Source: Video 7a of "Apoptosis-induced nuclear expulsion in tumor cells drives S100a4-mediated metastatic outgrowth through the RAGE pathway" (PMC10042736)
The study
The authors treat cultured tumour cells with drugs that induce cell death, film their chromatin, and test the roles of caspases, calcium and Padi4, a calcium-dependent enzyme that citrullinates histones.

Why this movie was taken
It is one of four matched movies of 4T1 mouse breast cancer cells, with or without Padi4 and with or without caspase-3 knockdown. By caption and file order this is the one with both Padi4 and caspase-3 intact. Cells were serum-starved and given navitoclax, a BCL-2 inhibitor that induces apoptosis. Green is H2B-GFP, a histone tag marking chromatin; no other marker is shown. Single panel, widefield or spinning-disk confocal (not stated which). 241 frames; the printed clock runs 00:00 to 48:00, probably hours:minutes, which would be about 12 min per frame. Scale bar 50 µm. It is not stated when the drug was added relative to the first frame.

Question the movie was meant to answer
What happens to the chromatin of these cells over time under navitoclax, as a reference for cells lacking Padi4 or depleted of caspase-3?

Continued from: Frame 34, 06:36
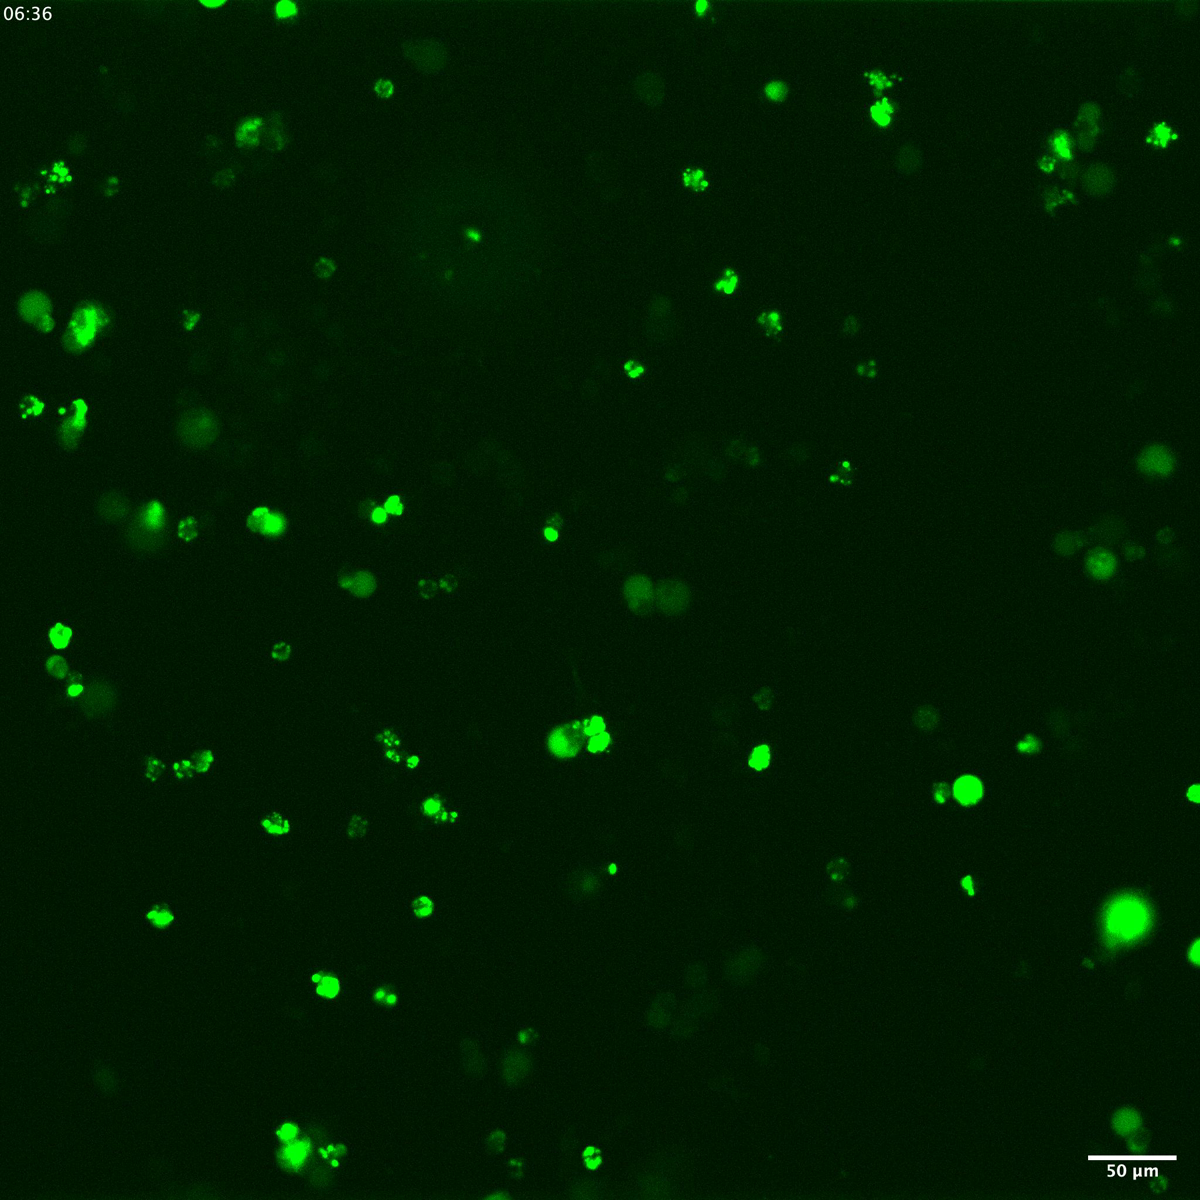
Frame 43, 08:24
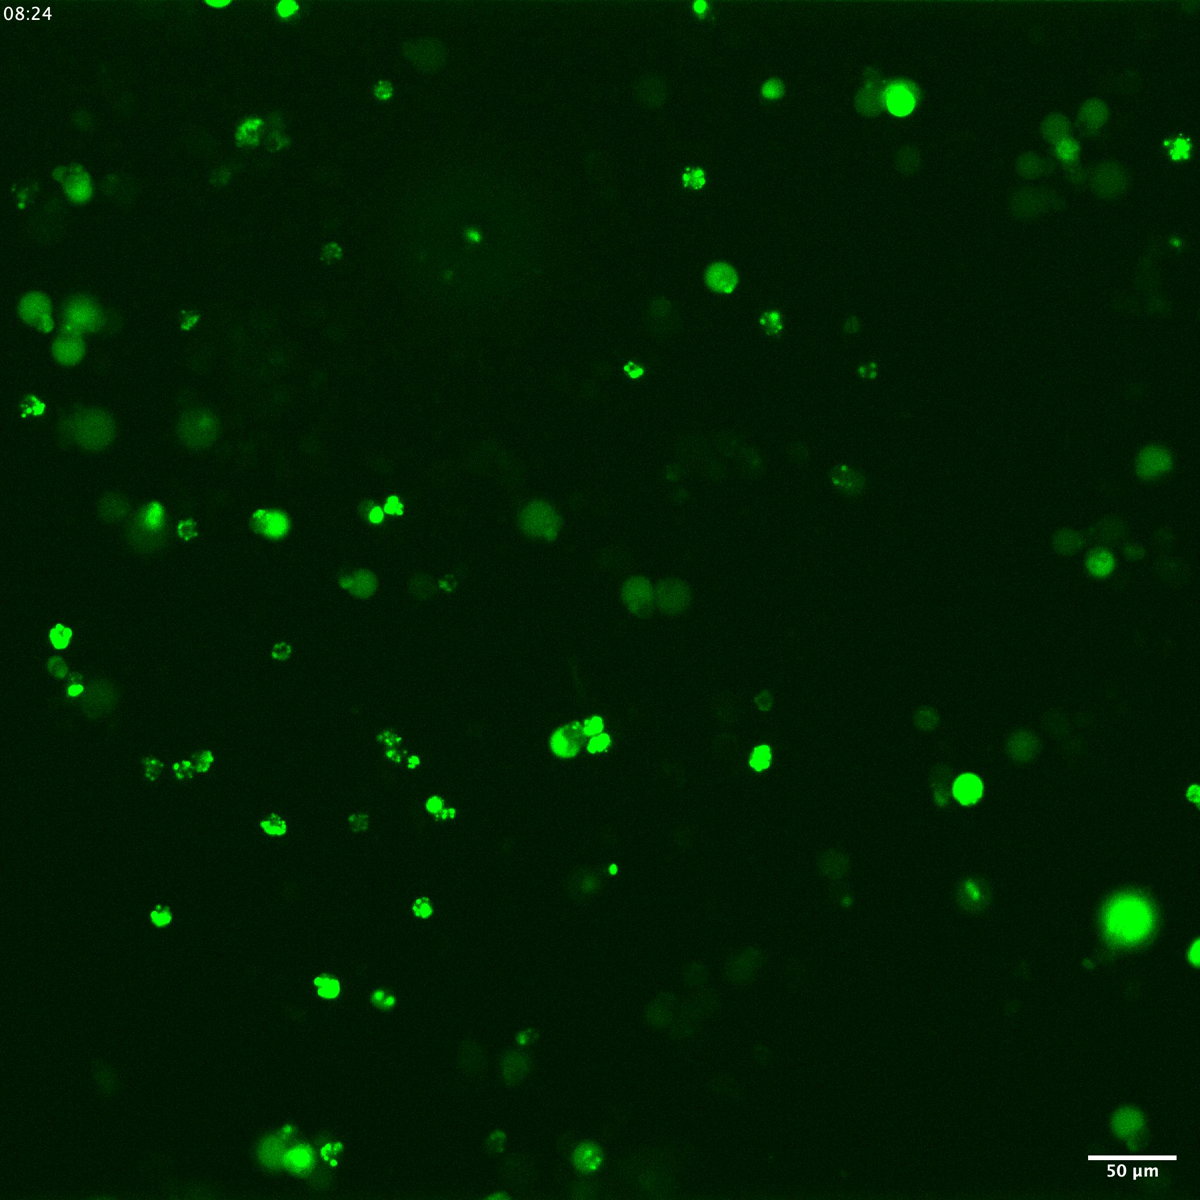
Dispersal of already fragmented chromatin now dominates, with roughly ten cells or clusters converting, and some are slow enough to show how it happens. A cell holding one dense bead gains a diffuse H2B body by 07:36–07:48, and the bead then dwindles as the body fills, leaving a smooth sphere about 25 µm wide with a small remnant by 08:24. An elongated mass likewise gives way to specks beside a dim sphere by 07:36, and the specks are then lost. Dense pieces therefore seem to unravel into one shared, rounded volume, which fits ruptured nuclear envelopes and chromatin flowing together into a ball that bulges from the dying cell; a thin bleb membrane may or may not still surround it. My switch-like description needs softening: onset may be abrupt, but unpacking can last most of an hour.

One cell keeps a dense rod inside its dispersed body from 07:12, so some chromatin resists. Calcium-activated Padi4 could drive the loosening, but H2B does not test this. Other cells remain beaded, and no new broad halo appears.

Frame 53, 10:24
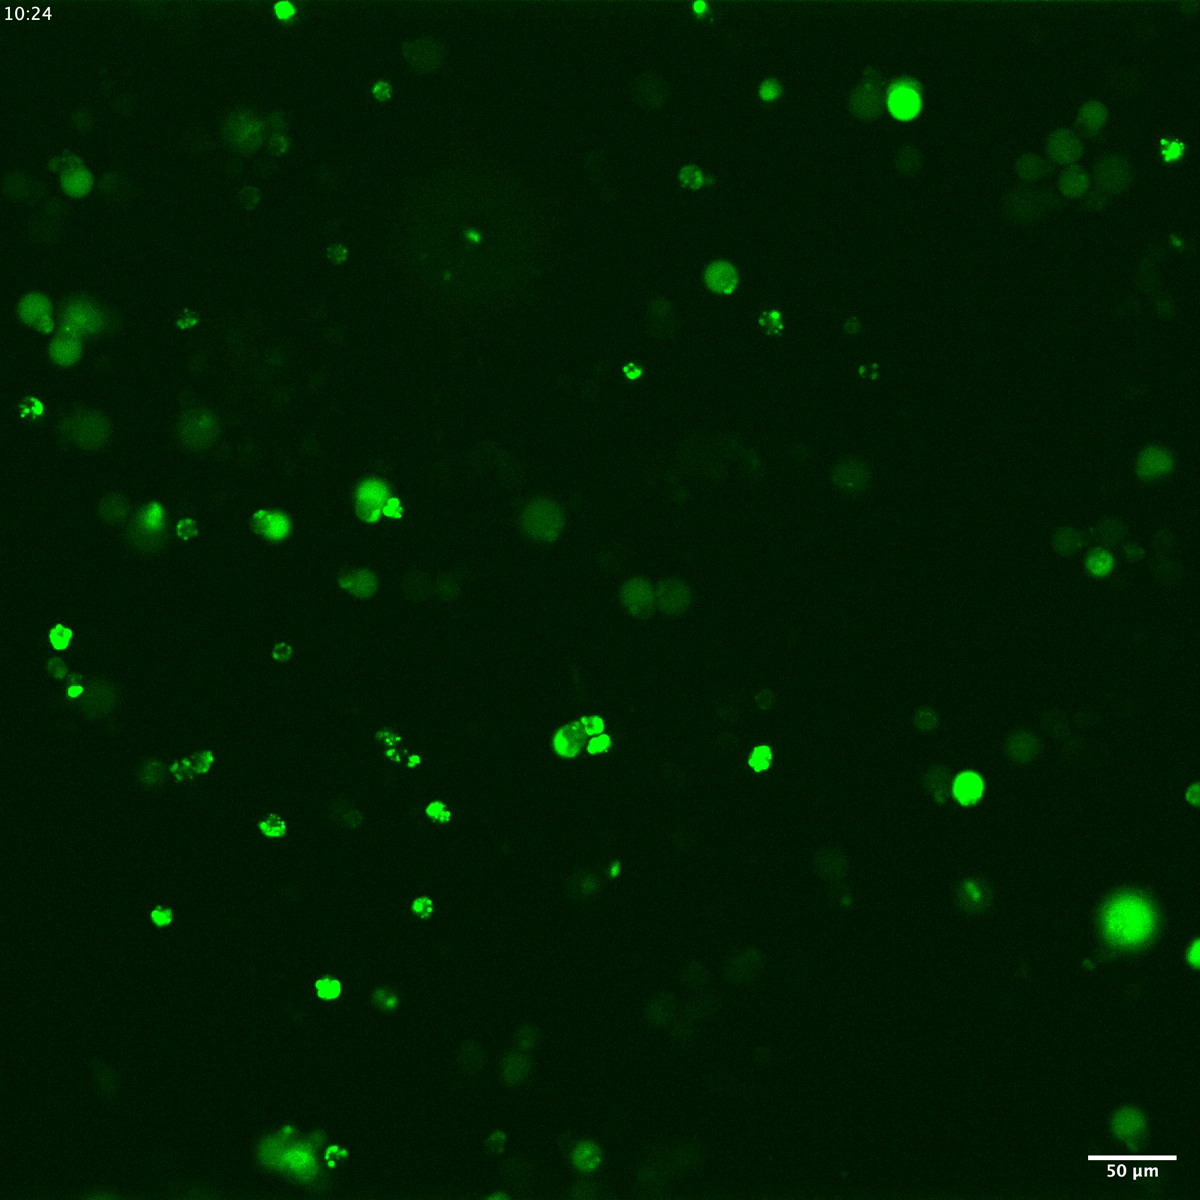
Dying cells keep unpacking their fragmented chromatin one at a time, and a touching pair shows the loss of compaction is set within each cell. One member holds a dense, stable bead until 09:24, then by 09:36–09:48 throws out a bright H2B ball about 20 µm wide to one side, with a denser remnant at its base; its clumped partner barely changes, so a shared focal shift is unlikely. Hours of stability before such a jump suggest sudden loss of ion and water control rather than gradual loosening, and the sideways bulge fits chromatin being expelled from the cell body.

Other cells unpack more quietly: a large beaded nucleus toward the top of the field fades into haze by 10:24, and several speckled cells become dim, even bodies. Their low signal probably reflects dilution, though histone leakage or defocus could add to it. Calcium-activated Padi4 remains a plausible driver, untested by H2B.

Many beaded cells and the resistant rod persist, older balls keep their outlines, and no new broad halo appears.

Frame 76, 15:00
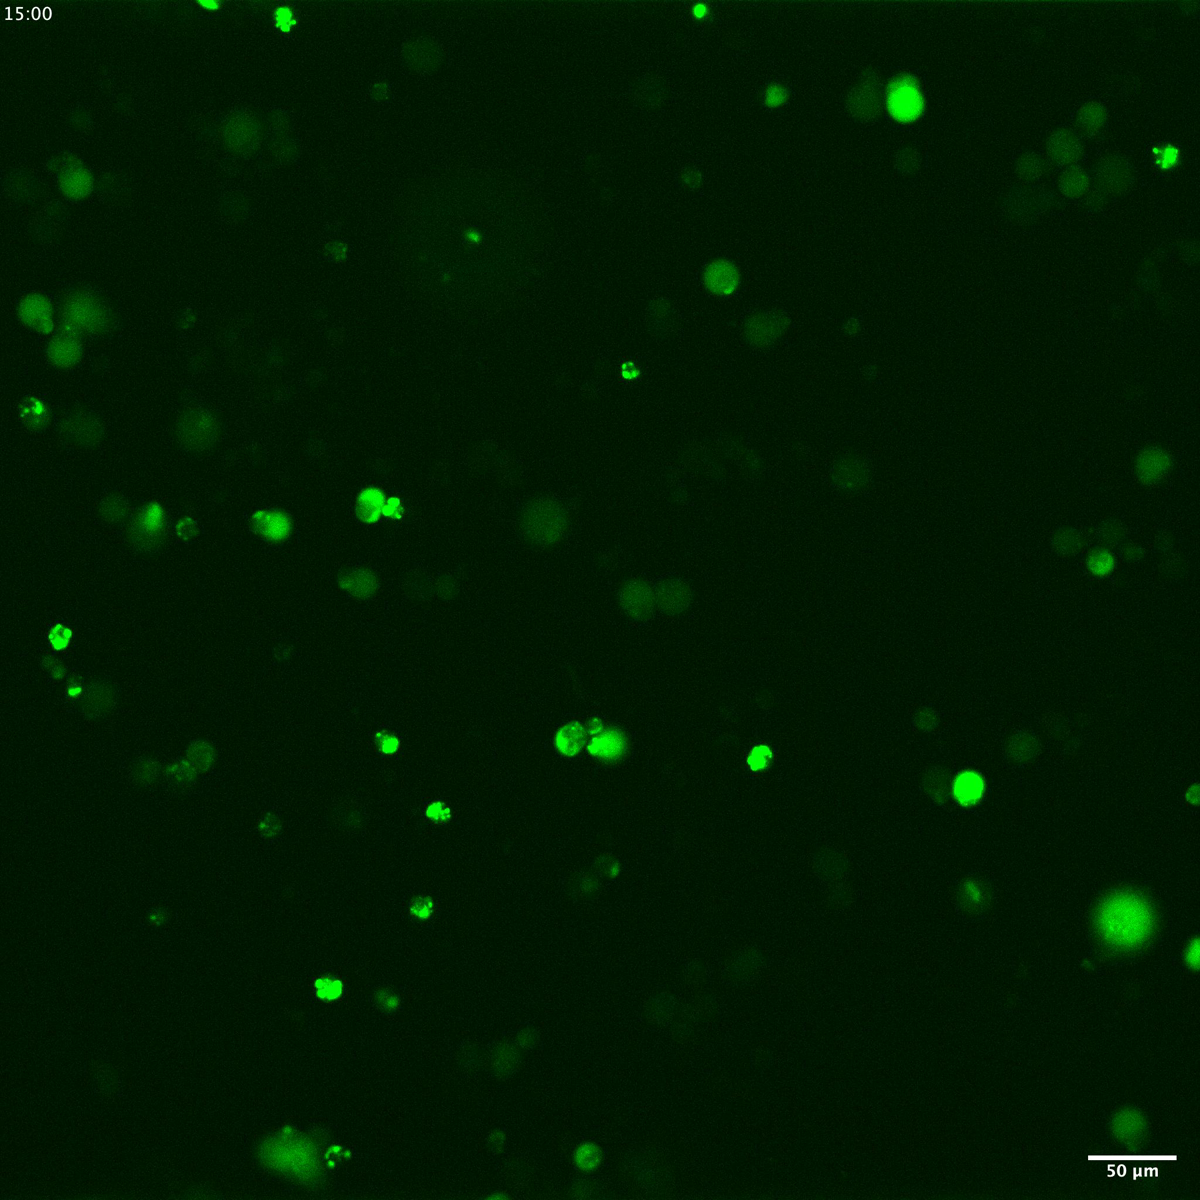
Dying cells now take two routes out of the fragmented state: some unpack their chromatin into a swollen body, while others lose H2B signal with little enlargement. In the central clump, one dense lobe begins to spread by 12:00 and is a bright, hazy body over 20 µm wide by 12:48, with a dense piece left at its edge. A scattered, beaded cell elsewhere becomes a dim, smooth two-lobed body by the same time.

By contrast, two bright fragmented nuclei below and left of the clump hold their signal until 12:48 but are dim specks by 13:24, and another small beaded cell fades almost completely by 12:00. My earlier preference for dilution therefore looks too broad. Caspase-activated DNase could have cut this chromatin into nucleosomes small enough to leak through a permeable membrane, although histone degradation or defocus is possible.

One beaded cell regroups into a compact mass by 14:12, so fragments can still coalesce. Most older spheres persist, and no new broad halo appears.

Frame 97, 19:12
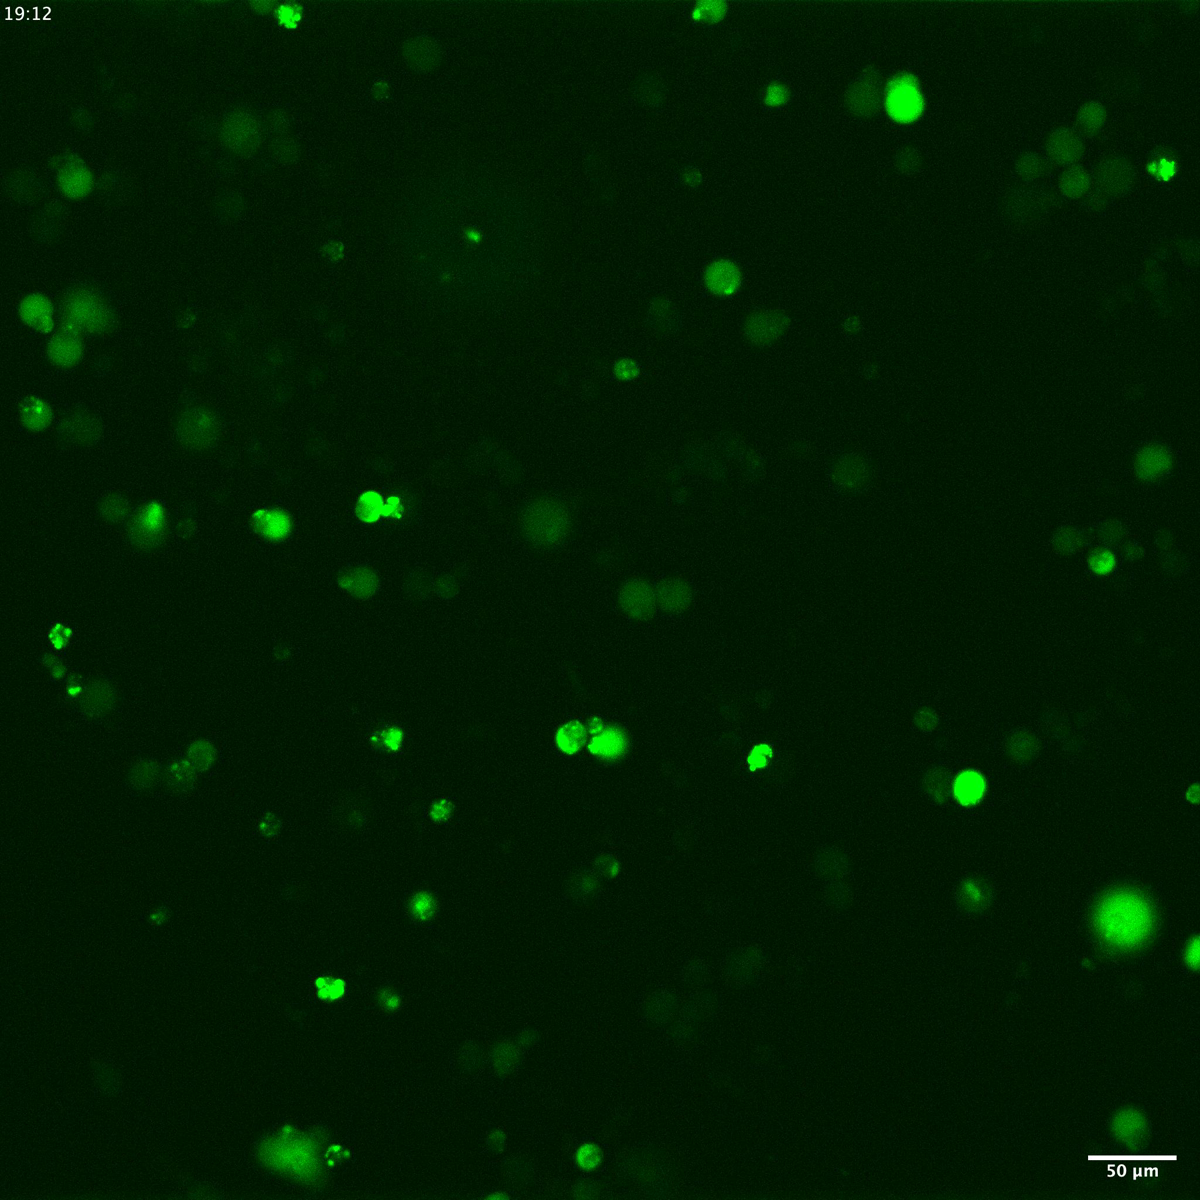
Dying cells are still unpacking fragmented chromatin, but fewer convert per hour and several stop partway. A small beaded cell above the field's centre keeps its bright lumps until about 17:00, then by 17:48 is a dimmer round body about 14 µm wide with specks inside. Another beaded cell, below and left of the central clump, makes a similar change by 18:24, and a compact mass at the top edge becomes a larger, paler body with one bright bead. Long stability followed by quick change again fits late loss of ion and water control. The leftover beads suggest some chromatin resists loosening, perhaps because Padi4 activity or water entry is limited.

One dispersed body draws in again: in the touching pair left of centre, the ball that bulged out near 09:36 has lost its hazy lobe and is a rounder, bright sphere. Loss of water or of a bleb could do this, though rotation is possible.

One speckled cell to the left fades almost completely, probably through leakage or degradation of histone, since steady neighbours argue against bleaching. Most older balls barely change over these four hours, so dispersed chromatin can hold together long after unpacking. No new broad halo appears.

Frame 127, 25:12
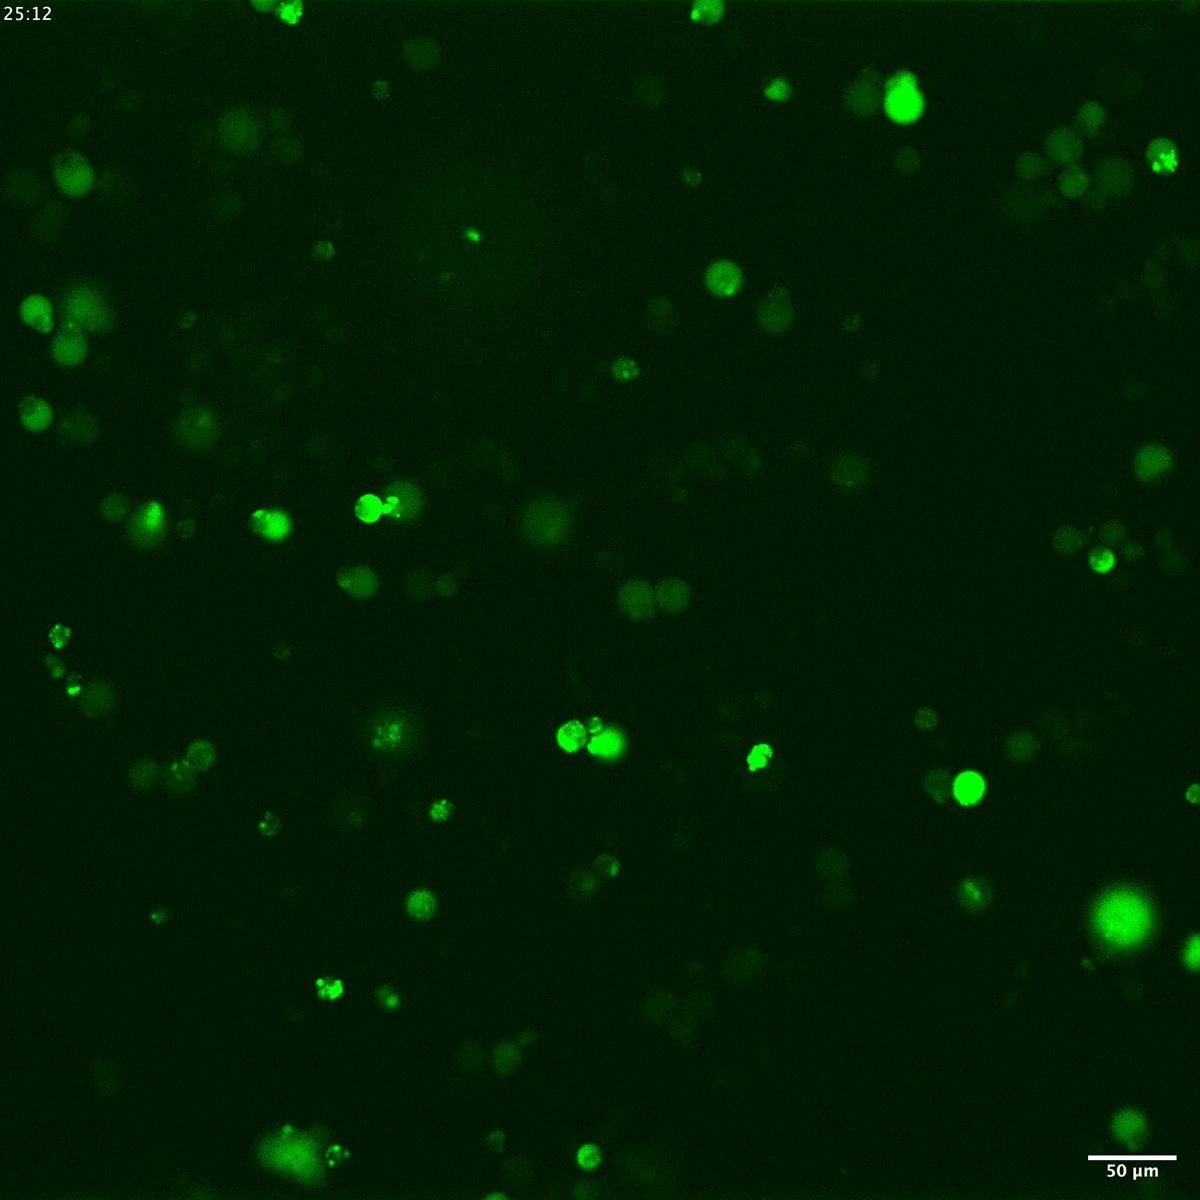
Dying cells are still unpacking their chromatin a few at a time, and some now hold dispersed and resistant chromatin side by side. Left of the central clump, a compact beaded cell loosens by 20:12 into specks inside a faint H2B haze roughly 30 µm wide, then barely changes for five hours. The quick start and long stall suggest sudden loss of ion and water control that loosens only part of the chromatin. Its soft border could mean limited leakage through a failed membrane, although a swollen body partly out of focus would look similar.

In the touching pair farther up, the second member now follows the first: a dim ball grows out to one side of its beads from about 20:24 and is about 24 µm wide by 22:12, while the beads stay in place. Its bright neighbour, which opened near 09:36, stays a compact sphere. The two therefore released chromatin about eleven hours apart although they touch. Another speckled cell, below, smooths almost completely by about 21:12, and one at the upper right swells around leftover beads by 25:12. Calcium-activated Padi4 may set how far each cell unpacks, but H2B does not test this. The first halo and most older balls persist.

